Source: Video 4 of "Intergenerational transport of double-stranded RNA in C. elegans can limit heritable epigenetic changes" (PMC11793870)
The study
The authors study how double-stranded RNA moves from the circulation of a parent C. elegans into its germline and progeny, and how this affects gene regulation in the germline. One gene they follow, sdg-1, lies within a retrotransposon and encodes the protein SDG-1.

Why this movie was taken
It is part of the description of where SDG-1 is found in living animals over time. The sdg-1 gene was tagged at its 3' end with mCherry by genome editing, apparently in an otherwise wild-type background. Fluorescence is shown inverted, so darker means more SDG-1::mCherry. Single panel: oocytes and embryos in utero in an adult hermaphrodite. The authors note that punctate intestinal signal is likely autofluorescence, and that apparent extracellular specks around the proximal germline could be non-specific. Scale bar 20 µm. No clock is printed and the frame interval is not known; the file has 270 frames but only about 9 distinct images.

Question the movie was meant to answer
Where in the cell is SDG-1::mCherry in oocytes and embryos, and does its distribution change over time?

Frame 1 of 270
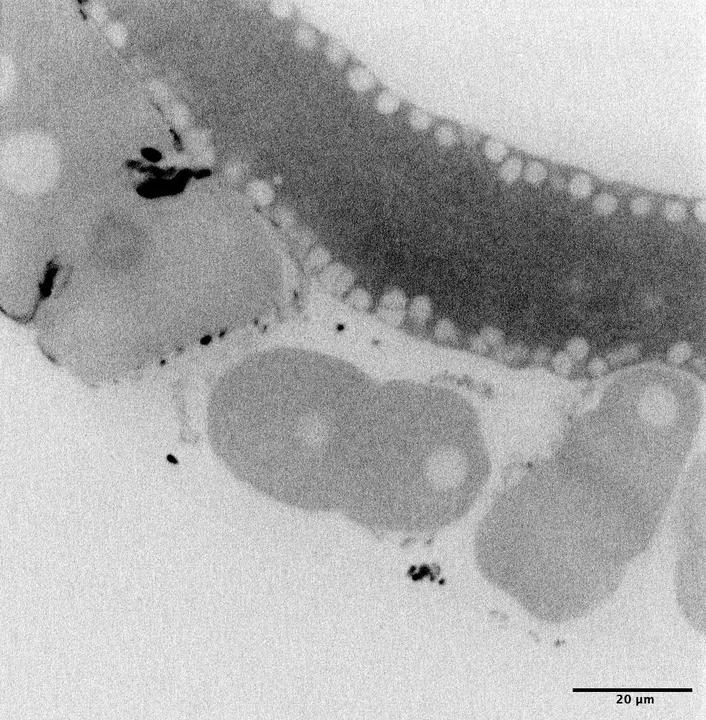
SDG-1::mCherry is being followed through the hermaphrodite germline, from syncytium to oocyte to embryo. In the distal arm, germ nuclei line a shared cytoplasmic core, the rachis, which supplies growing oocytes. An oocyte arrested in meiotic prophase matures next to the spermatheca, is ovulated and fertilised, then divides in the uterus. The test is whether SDG-1 stays in one compartment through these transitions.

For now the protein is mainly cytoplasmic. It is strongest in the rachis, while the small peripheral germ nuclei exclude it; the oocytes and embryos carry a weaker, even cytoplasmic pool, perhaps inherited from the syncytium. The oocytes differ: one excludes SDG-1 from its large nucleus, whereas its neighbour nearer the embryos, probably the most proximal (−1) oocyte, has a diffuse, modest enrichment where the nucleus should be. SDG-1 has probably entered that nucleus as maturation approaches, although this frame cannot show whether the envelope is intact.

The central embryo looks two-celled. Its smaller cell, probably P1, clearly excludes SDG-1 from its nucleus; the larger, probably AB, has only a small, faint clearing, from either focus or cell-cycle stage. The adjacent embryo also has one clear nucleus. Intense deposits around the oocytes may be non-specific and are not evidence of secretion.

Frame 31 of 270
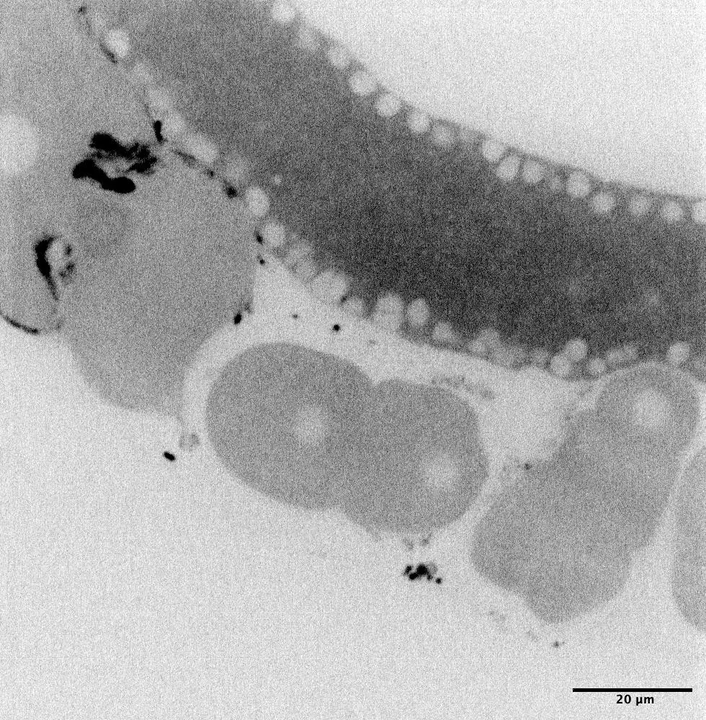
The proximal oocyte is probably maturing. Its nuclear enrichment of SDG-1::mCherry stands out a little less, because the surrounding cytoplasm has become denser while the patch itself has barely changed. The patch is still about 11 µm across, about a fifth denser than the cytoplasm and bounded, so its contents have not yet spread; an intact envelope, or a leaky one that still encloses the nuclear volume, would both look like this. The cell has reshaped too: it has drawn back from the space beside the central embryo and now bulges on its outer side. In C. elegans, cortical rearrangement and stronger gonadal sheath contractions accompany maturation, and the deposits around the oocyte have been rearranged, consistent with such squeezing. Ovulation is not visible. The more distal oocyte still excludes SDG-1 from its nucleus, so the enrichment is restricted to the proximal one.

In the central embryo, AB's clearing is now slightly larger and more distinct, so its nucleus excludes SDG-1 too. P1's has become less sharply bounded, perhaps from focus or approaching mitosis. The rachis and its germ nuclei are unchanged.

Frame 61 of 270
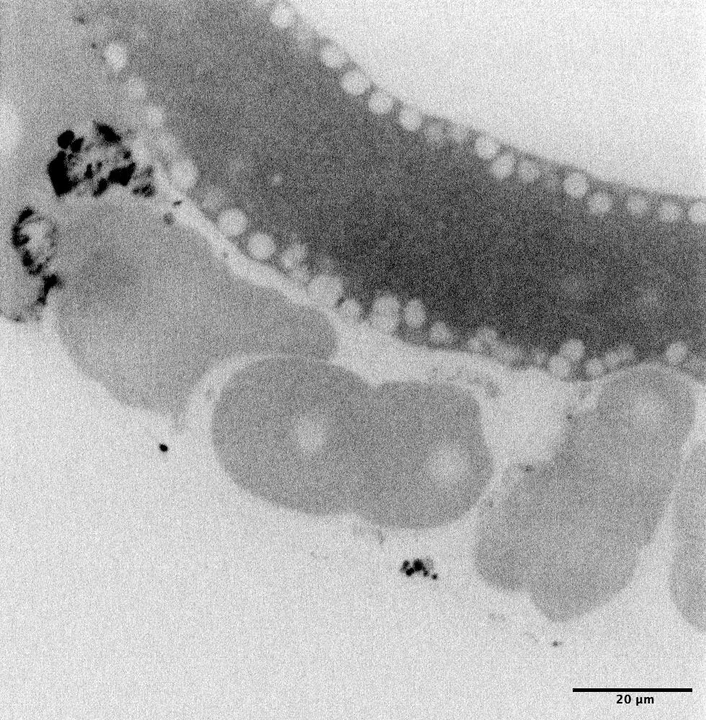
The proximal oocyte is now probably being ovulated. It has pushed a broad lobe into the space between the distal arm and the central embryo, and a clear gap has opened along the side that had pressed against the distal arm. In C. elegans, sheath contractions pull the dilating spermatheca over the oocyte, which squeezes and elongates it like this; neither the sheath nor the spermatheca is labelled here. The intense deposits that lined that side are mostly gone, and the remaining masses sit behind the oocyte, next to its more distal neighbour. That fits material outside the oocyte being left behind.

SDG-1::mCherry enrichment near the oocyte's trailing end has lost its nuclear outline and grades into the cytoplasm, although its centre is still about as dense as before. The envelope has probably broken down, and its former contents are beginning to disperse from the centre outward.

Both nuclei of the two-celled embryo still exclude SDG-1. The adjacent embryo's clearing has lost about a third of its contrast, from focus or approaching mitosis.

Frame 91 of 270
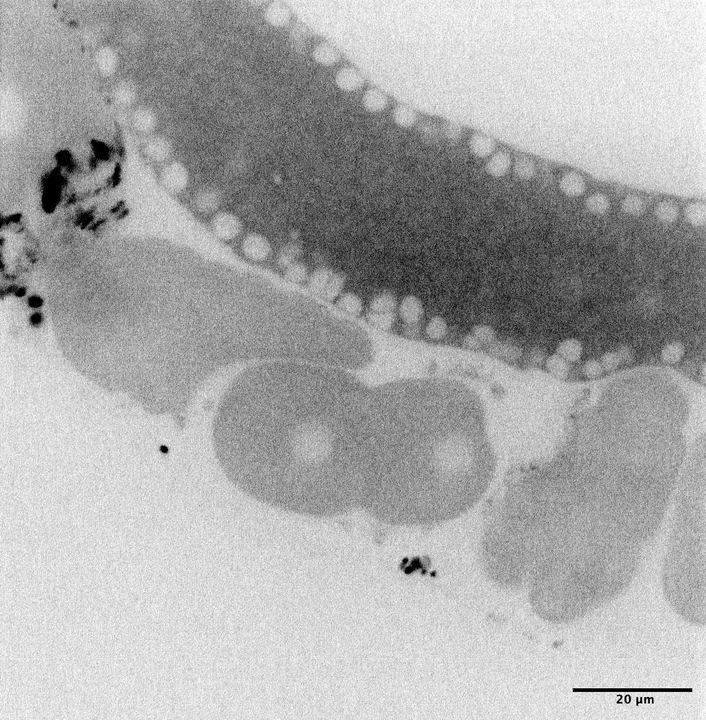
The proximal oocyte is still being ovulated. Its leading lobe has slid roughly 6–7 µm farther over the two-celled embryo, while its trailing shoulder has withdrawn by a similar distance and rounded off, widening the gap toward the distal arm. Leading and trailing ends moving the same way suggests the whole cell is being translocated, probably as the spermatheca is drawn over it, rather than just squeezed. The intense deposits stay behind and are spreading apart next to the more distal oocyte, which supports their lying outside the ovulating cell. A grey zone still links its trailing end to them, so separation may be incomplete.

SDG-1::mCherry in this oocyte is still denser toward its trailing end, by roughly a fifth over the cytoplasm just around it, but the patch is broad and unbounded, as expected if former nuclear contents are mixing out slowly. Glow from the nearby deposits may add to it. The more distal oocyte's nucleus still excludes SDG-1.

AB and P1 still exclude SDG-1 from their nuclei; AB's clearing is slightly broader, perhaps from nuclear growth or focus. The adjacent embryo's clearing has all but vanished, so mitosis or focal drift both remain possible. At the opposite end of that embryo a notch has sharpened, probably where two of its cells meet.

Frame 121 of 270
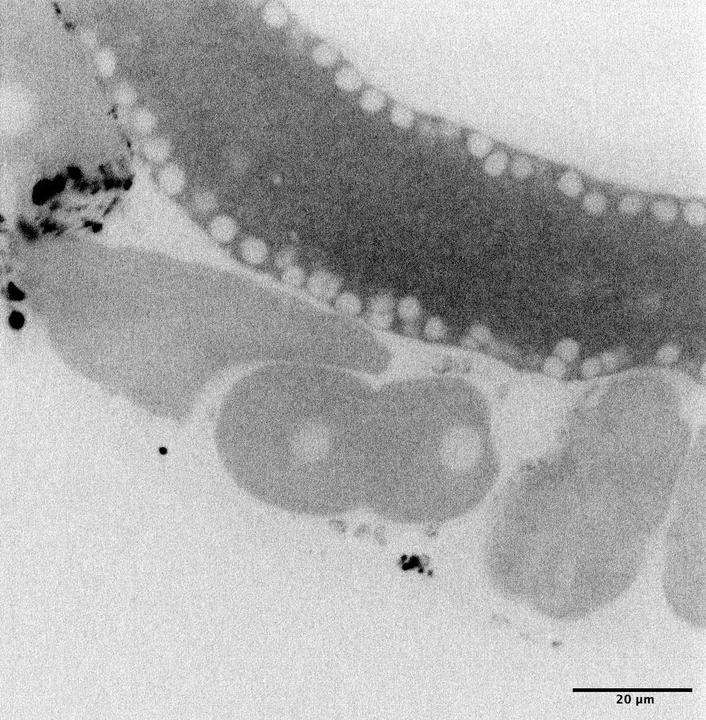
The proximal oocyte is still in transit, but it is now stretching more than moving as a whole. Its leading lobe has advanced only about 2–3 µm more along the two-celled embryo, while its rear has flattened into a taper that still reaches the deposits. Probably the leading part is being drawn forward while the rear is still held or squeezed, so release from the gonad arm remains unproven. The deposits now sit as a compact band between this oocyte and its distal neighbour.

The oocyte's SDG-1::mCherry is closer to uniform, but a weak excess of roughly a tenth remains near its rear, consistent with former nuclear contents still mixing out or with glow from the deposits. The distal neighbour still excludes SDG-1 from its nucleus.

P1's nuclear clearing is larger and sharper, from nuclear growth or focus, which weakens my earlier suggestion that P1 was nearing mitosis. AB is little changed. The adjacent embryo's marginal notch has become much shallower, perhaps through cortical relaxation or being pressed by surrounding tissue; no distinct nuclear clearing has returned.

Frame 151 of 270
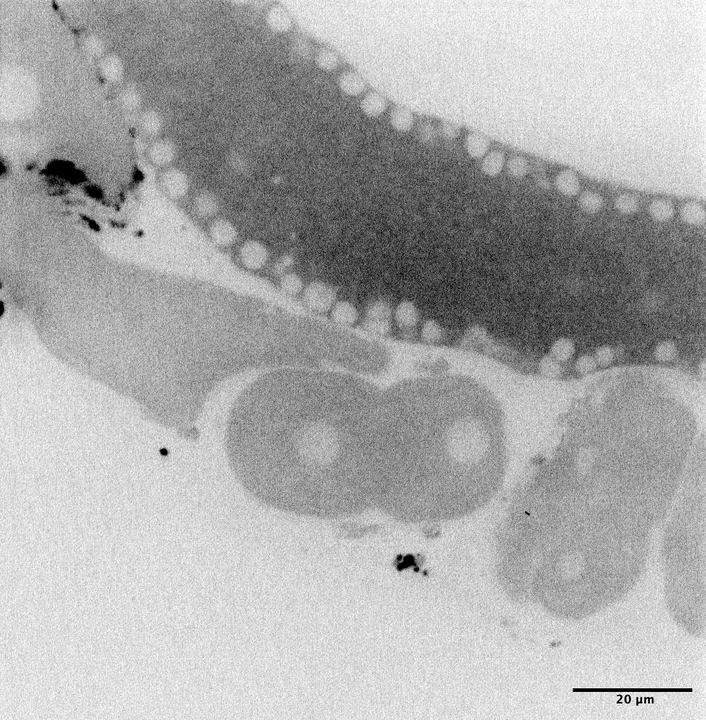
Nuclei are probably re-forming in the adjacent embryo. Two small SDG-1::mCherry-poor clearings, each 3–4 µm across, now lie about 18 µm apart, one of them inside a rounded cell contour beside the shallow notch. Small, faint clearings fit young nuclei that have just begun to exclude SDG-1 after mitosis, although nuclei drifting into focus could look similar. They lie about 13 and 29 µm from the clearing that was lost, and the embryo's lobes suggest several cells, so they need not be daughters of that nucleus. AB's nuclear clearing has grown to about 7 µm and now matches P1's, as expected of interphase nuclear growth.

The ovulating oocyte has stalled: its leading lobe has not advanced, while its rear has thickened again and extends back beneath the deposits. The taper was therefore not the start of release; the rear probably relaxed between sheath contractions. Its former nuclear enrichment can no longer be distinguished, so SDG-1 has probably mixed through the cytoplasm, unless the patch has moved out of view with the rear. The distal neighbour has wedged toward it, bringing deposits along its front edge, and its nucleus still excludes SDG-1. The two-celled embryo has shifted about 1–2 µm away from the oocyte.

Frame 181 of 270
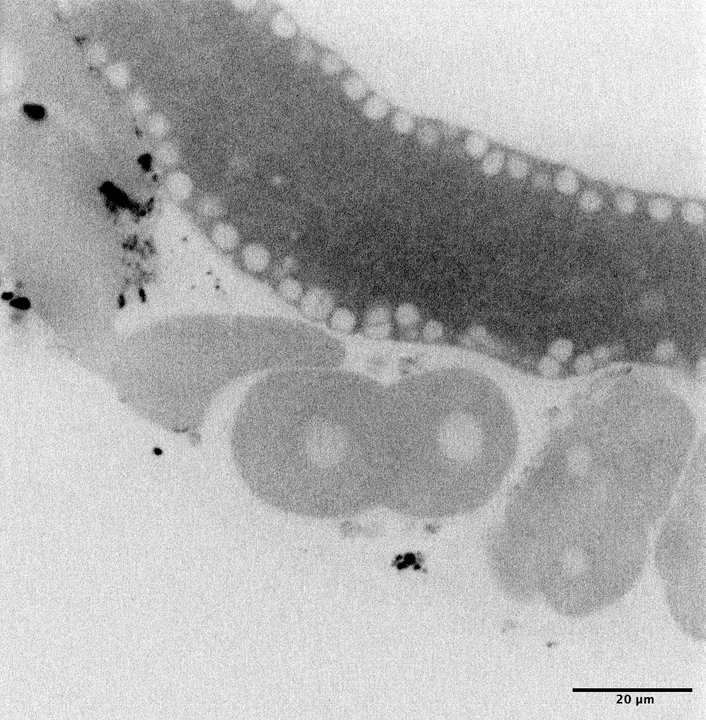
The proximal oocyte is close to completing ovulation, probably into the spermatheca. It has become a compact, smoothly bounded cell: its rear has rounded off and a pale cleft partly separates it from the gonad arm, while its leading lobe has pulled back about 8 µm along the two-celled embryo. A grey zone still bridges its rear to the gonad arm on the outer side, so release is not yet complete. The earlier stall was therefore a late stage of transit. The rounding fits release of tension as the unlabelled distal spermatheca begins to close behind the cell; fertilisation cannot be seen. Its SDG-1::mCherry remains cytoplasmic and even.

The distal neighbour has apparently filled the vacated space as the new −1 oocyte. The deposits stay behind with it, scattered along its front edge, with a few specks in the gap. Its pale nucleus is now largely out of view, so nuclear entry cannot be judged.

The adjacent embryo's two clearings are slightly larger, about 4 µm, and darken less at their centres, supporting young nuclei that are growing and excluding SDG-1. AB and P1 still exclude it from enlarged nuclei, now 7–8 µm across, which lie about 2–3 µm closer together.

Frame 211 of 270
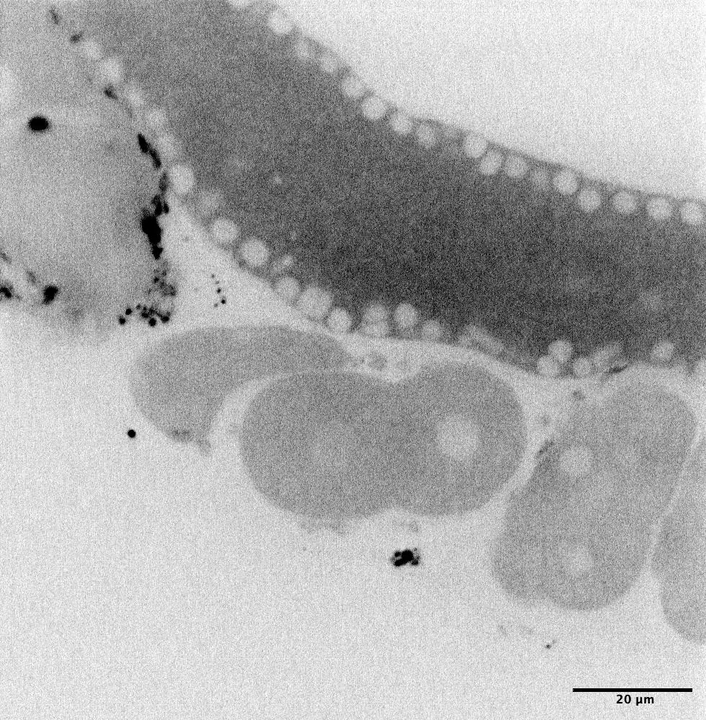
The ovulated oocyte has now separated from the gonad arm. Its rear is fully rounded and a pale gap divides it from the new −1 oocyte. The grey bridge has gone and the rear has drawn forward about 3 µm, as expected if the unlabelled distal spermatheca has closed behind the cell. Its SDG-1::mCherry stays even. The −1 oocyte has rounded up and the deposits now line its front edge, further evidence that they lie outside the ovulated cell; its nucleus cannot be judged.

In the two-celled embryo, AB's nuclear clearing has lost more than half its contrast while P1's stays sharp. AB is known to divide before P1 (PMC7972452), so AB's envelope is probably becoming permeable and letting SDG-1 in. The fading region keeps its diameter of nearly 8 µm, which fits filling in place better than a nucleus slipping out of focus, though focus could still contribute. The adjacent embryo's two nuclei still exclude SDG-1, so any entry is cell-specific.

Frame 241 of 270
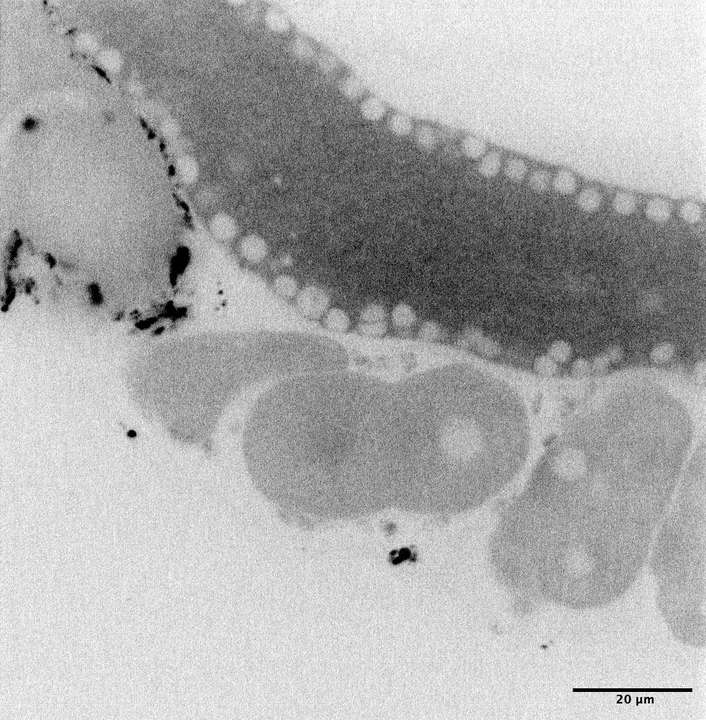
AB's nuclear region has now switched from excluding SDG-1::mCherry to holding about a fifth more than the cytoplasm: a diffuse patch, as wide as the clearing it replaces, sits where that clearing faded. Defocus could hide a pale nucleus but would not make it denser than its surroundings, so this strengthens the case that SDG-1 enters as AB begins mitosis. Binding is not required. In C. elegans oocytes, soluble tubulin and even an inert tetrameric GFP concentrate in the nuclear volume once the envelope becomes permeable, because yolk granules and mitochondria stay outside it (PMC11222656). SDG-1 may concentrate the same way, or may be retained on chromatin or spindle material. The first oocyte's early enrichment looks similar, perhaps marking the same kind of envelope permeabilisation. P1 and both nuclei of the adjacent embryo still exclude SDG-1, so entry remains cell-specific.

The new −1 oocyte has advanced about 3–4 µm and bulges into the gap, probably pushed by the gonad's contents or sheath contractions. Deposits gather into clumps around its front edge, while the ovulated oocyte stays separate with even SDG-1.

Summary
In the adult germline, the syncytial rachis supplies cytoplasm to oocytes, which mature one by one, are ovulated and develop in the uterus. SDG-1::mCherry is strongest in the rachis and weaker but fairly even in oocytes and embryos, which probably inherit it. Germ nuclei exclude it throughout.

At frame 1 the proximal oocyte held an SDG-1 enrichment about 11 µm across where its nucleus should be. It was still bounded at frame 31, lost its outline by 61, spread and weakened through 91 and 121, and could not be distinguished at 151, probably as the envelope broke down and its contents mixed out. Meanwhile the oocyte pushed a lobe over the two-celled embryo (frames 61–121), stalled at 151, rounded at 181 while still bridged to the gonad arm, and separated from it by 211, probably into the unlabelled spermatheca. Its neighbour then became the −1 oocyte.

The adjacent embryo lost its one visible nuclear clearing by frame 91. Two small clearings appeared elsewhere in it at 151 and grew, probably young nuclei after division of one or more of its cells. AB's clearing faded at 211 and became an enrichment of about a fifth at 241, while P1 still excluded SDG-1. No frame interval is known, so rates cannot be given.

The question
The movie answers this partly. SDG-1::mCherry is mainly cytoplasmic in oocytes and embryos and is excluded from most visible nuclei. Its distribution does change: it occupies the nuclear region of the proximal oocyte (frames 1–31, then dispersing) and of AB (frame 241, after exclusion at 181). Both changes are probably tied to meiotic or mitotic division, because other nuclei in the same frames still exclude it. Companion movies show the same pattern: −1 oocytes with enriched nuclei, and a zygote and a later embryo whose nuclei switch from exclusion to enrichment and then fade. The adjacent embryo's lost clearing and later new ones fit this weakly; they lie in different places, and no enrichment was seen there.

Envelopes, chromatin and spindles are unlabelled, the images are sparse and cells may shift in focus, so the movie cannot establish when the envelope opens or what SDG-1 associates with. The extracellular specks cannot be assigned to SDG-1.

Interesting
1. SDG-1 becomes about a fifth denser than cytoplasm in AB's nuclear region (frame 241). It may bind chromatin or spindle material, but binding is not needed: in C. elegans oocytes, soluble tubulin and an inert GFP tetramer concentrate in the nuclear volume at envelope breakdown because yolk and mitochondria are kept out (PMC11222656). I am fairly sure of the enrichment and unsure of its cause. Test: image SDG-1::mCherry with histone and tubulin markers in z-stacks, using an inert mCherry fusion of similar size as control; only enrichment beyond that control would argue for binding.

2. The rachis is brighter than the oocytes. SDG-1 could be diluted as oocytes grow and take up yolk, or be degraded or no longer made. I am confident of the difference, but optical depth may contribute. Test: compare with free mCherry, follow photoconverted SDG-1, and measure sdg-1 mRNA.

3. The intense deposits stay behind during ovulation and gather around the next oocyte (frames 61–241). They are probably outside the oocytes, perhaps associated with the sheath or trapped in the gonad arm; whether they contain SDG-1 is unknown. Test: image untagged animals under the same settings, then add sheath-membrane and yolk markers.

